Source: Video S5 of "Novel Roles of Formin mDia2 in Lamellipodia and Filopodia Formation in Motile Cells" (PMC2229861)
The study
The authors ask what mDia2, a protein that nucleates actin filaments and binds their growing barbed ends, does in protrusion of the cell edge. They deplete it with siRNA or express an active mutant, and use light and electron microscopy. The protrusions studied are sheet-like lamellipodia and spike-like filopodia.

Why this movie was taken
It follows the active mutant over time in a live B16F1 mouse melanoma cell. The cell expresses GFP-ΔGBD-mDia2, which lacks the GTPase-binding domain and part of the inhibitory domain and is constitutively active. It is a single greyscale GFP fluorescence panel; brightness reports where the tagged mutant is, not actin or the membrane itself. There is no phase contrast channel. The printed clock (minutes:seconds) runs from 00:00 to 10:24 over 38 frames; the exact frame interval is not stated. There is no scale bar in the frames shown. Live cells were kept at 35 °C.

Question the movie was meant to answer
Where is active mDia2 in the cell, and does its distribution change over time, and if so how?

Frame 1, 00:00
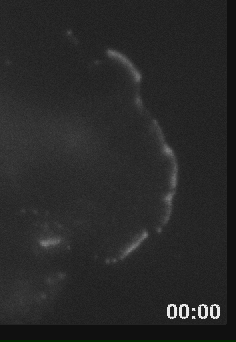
This B16F1 melanoma cell has placed active mDia2 in a narrow line along a broad, convex margin, probably the tip of a lamellipodium, although membrane and actin are not labelled. A lamellipodium normally advances as actin filaments add subunits at barbed ends facing the membrane, and Arp2/3-generated branching is known to supply many of those ends. mDia2 works as a dimer: its FH2 domains nucleate filaments and stay on the growing barbed end, while FH1 feeds in profilin-actin (PMC5969902). The full-length protein folds into an autoinhibited state that Rho-family GTPases help open; removing the GTPase-binding domain and part of the inhibitory domain leaves this mutant constitutively active. The movie asks where it settles when that control is lost, and whether it stays there.

The mutant is not spread evenly. Only a faint haze fills the cell body, so active mDia2 is being selectively recruited or retained at the edge, either by barbed ends or by membrane partners. The line is broken into segments, with gaps and a few brighter foci where the edge bends; these foci could be local clusters of barbed ends, possibly filopodial precursors. One spike probably exists already: beyond the upper segment a lone punctum sits well outside the cell margin, with a faint straight trail pointing back toward it, as expected of a filopodium with mDia2 at its tip. A short bar and scattered puncta lie away from the main arc. One frame cannot show whether the edge is advancing.

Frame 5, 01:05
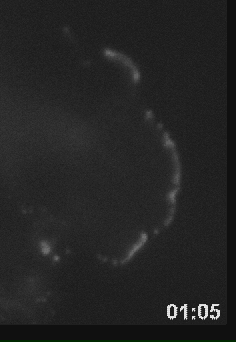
Active mDia2 stays at the margin but is redistributing along it, so the line seen at the start is breaking into a more patterned edge. The concave stretch linking the upper and middle arcs fades steadily and is almost empty by 01:05, while the neighbouring end of the middle arc resolves into separate puncta. The mutant is probably leaving, or clustering in, places where growing barbed ends are lost or gathered together; local membrane retraction or a small focus change could also contribute.

The middle arc bulges slightly outward and the lower segment creeps outward by a similar amount, whereas the upper segment holds position, so protrusion is slow and uneven. One focus on the middle arc slides steadily along the edge toward the upper gap. Such drift is expected if obliquely oriented filaments elongate while their mDia2-bearing ends remain at the membrane, but actin is not visible here. No new spike has emerged; the one beyond the upper segment now shows a faint shaft running back toward a punctum near the margin, and it shifts slightly outward without clearly lengthening. Away from the arc, the short bar condenses into a compact spot, and a punctum drifts up beside it.

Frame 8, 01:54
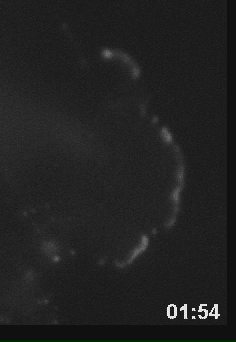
Active mDia2 is riding the advancing membrane while gathering into clusters along it. The middle arc keeps creeping outward and its mid-edge focus moves out with it; the lower segment also moves outward. That fits a protein held at the protruding tip; if it were locked into the actin network behind, retrograde flow would be expected to carry it inward.

At the upper end of the middle arc, the drifting focus seen earlier continues toward the gap, and the stretch of arc just behind it thins, leaving a compact, elongated patch. The two smaller puncta ahead move the same way, and the leading one fades. Shared direction favours lateral drift on obliquely growing filaments, though clustered complexes sliding in the membrane would look similar. The upper segment also becomes more uneven, with its far end now a bright focus, while the lower segment thickens and bends at the end facing the middle arc. The filopodium beyond the upper segment keeps its length, its tip and near end shifting together; no new spike projects.

Away from the arc, the compact spot disperses into haze by 01:54, leaving its neighbouring punctum; disassembly or a move out of focus could explain this.

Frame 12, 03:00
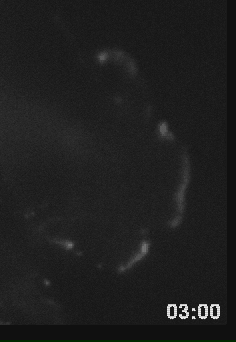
Active mDia2 keeps advancing with the middle and lower arcs while the complexes around them sort into isolated clusters. As the middle arc pushes outward, its label spreads into a fainter, smoother band and its mid-edge focus becomes indistinct. The drifting patch continues toward the upper gap and now separates from the arc, trailing a small tail, while the puncta ahead nearly vanish. The protruding edge and the patch are parting in different directions, as expected if they hold separate groups of barbed ends.

Between the middle and lower arcs, a punctum moves cellward and fades, probably marking a concave stretch that retracts or lags. The crown of the upper segment holds its position but dims, and only its end focus moves cellward while staying bright; bleaching alone would not spare individual clusters. Beside it the filopodium begins to lengthen by about a fifth, its tip moving outward while its near end stays put, so some labelled barbed ends are probably elongating well beyond the edge.

Away from the arc, a tapered streak replaces the haze by 02:11 and then stays nearly in place. With nearby puncta it lines up with the lower segment, so it may mark more of the cell margin or a fold rather than a cytoplasmic aggregate.

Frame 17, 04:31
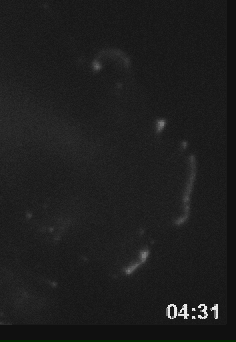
Active mDia2 is gathering into shorter lines and compact clusters while the middle arc keeps advancing. The arc moves outward along its length and its label narrows again, partly from sharper focus. From 03:42 its upper end begins to pinch off a punctum, isolated by 04:14. This repeats how the older patch formed; that patch has lost its tail and now creeps slowly along the margin. A cluster may be left behind when the edge beside it loses barbed ends, or may slide away on obliquely growing filaments of its own.

The lower segment shortens from both ends into a denser bar that still edges outward, suggesting clustering rather than loss. The upper segment curls tighter: its end focus moves cellward while the dimming crown holds its place. The label is therefore bending into a hook, and only its end, not the whole margin, moves inward. The neighbouring filopodium goes on lengthening and is now roughly two-fifths longer than at the start.

The tapered streak holds until 03:42, then abruptly shifts cellward and breaks into puncta and haze. That speed favours collapse of a small edge or fold over gradual mDia2 turnover, though it could also have left focus.

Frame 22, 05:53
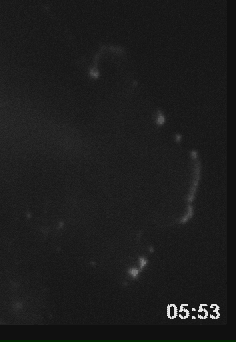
Active mDia2 is passing from continuous lines into discrete clusters that travel along the margin. The lower segment contracts and its middle empties, leaving two foci by 05:53; small puncta beyond each end creep toward it. Condensation of complexes, perhaps as the filaments carrying them converge, explains this better than simple release, although the edge itself could also be shortening.

The middle arc still edges outward and a new focus forms at its upper tip, while its inward-hooked lower end straightens. The punctum it shed moves steadily after the older patch and narrows the gap, so this cluster moves on its own and was not merely left behind. A faint punctum near the upper segment drifts toward that patch from the other side. Opposing motions rule out whole-cell drift and fit oblique filaments growing both ways, though membrane sliding remains possible.

The upper segment keeps dimming, but its crown edges outward while its end focus moves cellward, so the hook deepens from both sides. Protrusion at the crown with an inward-moving or bending end fits this better than retraction of the whole segment. The filopodium beside it remains as a faint shaft; no new spike projects.

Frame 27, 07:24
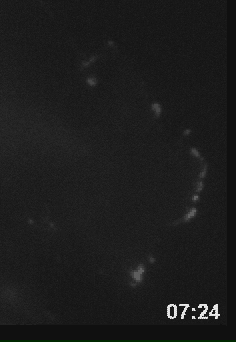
Active mDia2 is now clustering even along the advancing middle arc. The upper part of the arc bulges further outward while its smooth line breaks into beads. A slight focus change around 06:42 may sharpen the beads, but they persist, so probably the complexes or their barbed ends are gathering together.

The lower segment's two foci draw together and form one lobed cluster by 07:24, with the flanking puncta approaching from both sides. This supports convergence over simple release, since the complexes stay bright as the gap closes.

The shed punctum creeps after the older patch until 06:26, then turns outward and by 07:07 sits well beyond its former path, widening the gap. It is a single spot of similar brightness before and after, with nothing left behind, so one cluster moving out fits better than one dissolving as another forms. A brief local protrusion, perhaps an early spike, may have carried it; the clock step is longer here, and no shaft is clear yet.

The upper segment breaks into a short streak and a punctum. The punctum moves outward, the streak lies near the inner end of the faint filopodium, and the end focus detaches and moves cellward, so one labelled edge has split into clusters with different fates.

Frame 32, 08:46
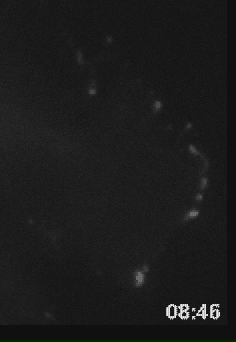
Active mDia2 is fusing into fewer, denser clusters at the lower margin. The lobed cluster becomes one compact body, and the upper flanking punctum moves steadily toward it until the two nearly touch. Filopodia are known to form when lamellipodial filaments elongate, converge and coalesce (discussed in PMC10047565), so this may be such a step, although actin is unseen.

The middle arc still edges outward with its lower beads. Its most protruding stretch dims, and its lower end draws in its tail to form a bright focus, so label is lost or thinned between clusters. The shed punctum creeps outward, and a faint thin line now trails from it toward the cell, from 07:40 onward. A labelled tip with a line behind it is what a short young filopodium should look like here, though membrane would be needed to confirm it. The older patch barely moves.

At the upper margin, the detached focus keeps moving cellward while the streak turns and slides outward along the line of the long filopodium, whose faint shaft continues beyond it. The outermost punctum also shifts outward, and a faint thread joins it to the streak. The streak may be a second group of barbed ends elongating along the older filopodium.

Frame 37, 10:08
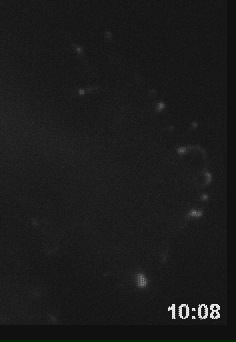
Active mDia2 finishes one fusion while label also gathers on a neighbouring margin. By about 09:18 the upper flanking punctum is absorbed into the lower cluster, leaving one compact body that edges slightly outward. This completes the convergence seen earlier and would suit many mDia2-capped barbed ends gathered into one filopodial tip, though no shaft is visible at this cluster. Above it, a faint streak stands out from 09:18 on the concave stretch, where only a trace of a line had run, and drifts toward the cluster. New recruitment or gathering of that trace could explain it.

The middle arc's lower beads, the shed punctum and the older patch creep outward as separate spots, as expected for elongating tips. The arc's upper focus instead slides cellward, drawing its thinning line into a hook. It may follow a deepening indentation, or oblique filaments may carry it along the margin.

The detached upper focus stops moving cellward by about 09:35 and swings sideways, trailing a faint tail whose far end stays nearly fixed. That looks like a bundle pivoting about its base. In a companion movie with phase contrast, a spike on another cell with this mutant points inward over the cell, its label at the tip; the same may be happening here. Nearby, the streak condenses into a punctum that keeps moving outward along the line of the long filopodium.

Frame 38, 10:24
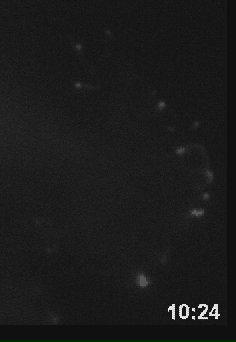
Active mDia2 ends the movie held mainly in separate clusters that keep moving, with only faint line left between them. In this last step the middle arc's beads, the shed punctum, the older patch and the fused lower cluster shift outward very little, if at all, and the arc's upper focus stays at the cellward end of its faint hook. The faint streak above the lower cluster barely moves and does not strengthen, so new recruitment there remains unproven.

The clearest change is at the upper margin: the detached focus continues its swing, now toward the outward-moving punctum, while the far end of its tail stays nearly fixed. A pivoting filament bundle explains this well; a bending edge is the alternative.

Over ten minutes, active mDia2 goes from a nearly continuous edge line to fewer, denser clusters. This fits lamellipodial barbed ends converging into filopodial tips. A companion movie of the same mutant with phase contrast supports it: there an edge line gathers into a dot at the end of a new dark, spike-like bundle. Clustering on membrane partners remains possible in this cell, which has no actin or membrane label.

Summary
MDia2 nucleates actin filaments and stays on their growing barbed ends. Without its GTPase-binding domain and part of its inhibitory domain, it remains active. In this B16F1 cell the mutant concentrates along a convex margin, with only faint haze in the cell body. It also marks the tip, and faintly the shaft, of one spike beyond the upper margin, almost certainly a filopodium, which lengthens by about two-fifths between about 01:54 and 04:31.

At 00:00 the edge label forms a nearly continuous, segmented line, probably a lamellipodial tip. By 01:54 a focus on the middle arc has drifted along the edge and become a patch; it separates by 03:00, and a second punctum follows by 04:14. The middle arc and lower segment advance, so their mDia2 travels with the protruding edge. The lower segment shortens into two foci by 05:53, merges by 07:24 and absorbs a neighbouring punctum by about 09:18. The upper segment curls, dims and breaks up: its end focus moves cellward while its crown edges outward. By 10:24 mostly separate clusters remain, several having crept outward, with a thin line on the middle arc. Converging barbed ends that seed filopodial tips would explain this, but actin and membrane are unseen.

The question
Active mDia2 sits mainly at the cell margin and at a filopodial tip, and its distribution clearly changes, from a nearly continuous line (00:00) through a segmented, clustering edge (01:54, 05:53) to mostly discrete clusters (08:46, 10:24). The movie answers where and how the label moves clearly for this one cell, but only partly answers what structures carry it. The line fits a lamellipodial tip and the outward-moving spots fit filopodial tips. A faint shaft is visible for the long spike, and a faint line trails the shed punctum from 07:40, but most clusters show none. Overall dimming includes bleaching, yet that does not explain clusters drifting and merging. Companion movies of the same study help: with phase contrast, this mutant gathers from an edge line into a dot on a dark, spike-like bundle, and full-length mDia2 also converges from a line into dots at filopodial tips. The pattern is therefore not peculiar to the mutant, though none of these movies shows that mDia2 causes the transition.

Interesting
1. Neighbouring clusters move along the margin in opposite directions (05:53) and some merge. Oblique filaments growing both ways could carry them; membrane sliding is the main alternative. In fibroblasts, actin bundles embedded in the lamellipodium drift sideways with retrograde flow and fuse where their tips meet (PMC7296148). I am sure of the motion, moderately sure of the cause. Test: image with labelled actin, add low-dose latrunculin or cytochalasin, or use an FH2 mutant that cannot bind actin.

2. The lower segment condenses with less loss than its neighbours: its total signal falls about 60% over the movie, against about 70% for the middle arc and 90% for the upper segment, while the cell-body haze falls by about half. Its cluster may therefore grow by pooling existing complexes more than by recruiting new ones, although its signal hardly falls in the first three minutes, when the haze drops by about a third, so some early recruitment is possible. Confidence is moderate, since bleaching was judged only from the haze. Test: FRAP or photoactivation of one segment before fusion.

3. Foci at the ends of two arcs slide cellward, drawing a thinning line into a hook (upper arc by 05:53, middle arc by 10:24), while the neighbouring edge advances. The upper one detaches and later swings sideways about a nearly fixed tail end (from about 09:35). They may track deepening indentations, or be tips of bundles that bend back over the cell, as one inward-pointing spike appears to do in a companion movie. The hooks are clear; the mechanism is a guess. Test: simultaneous membrane and actin imaging, then electron microscopy of the same cell.

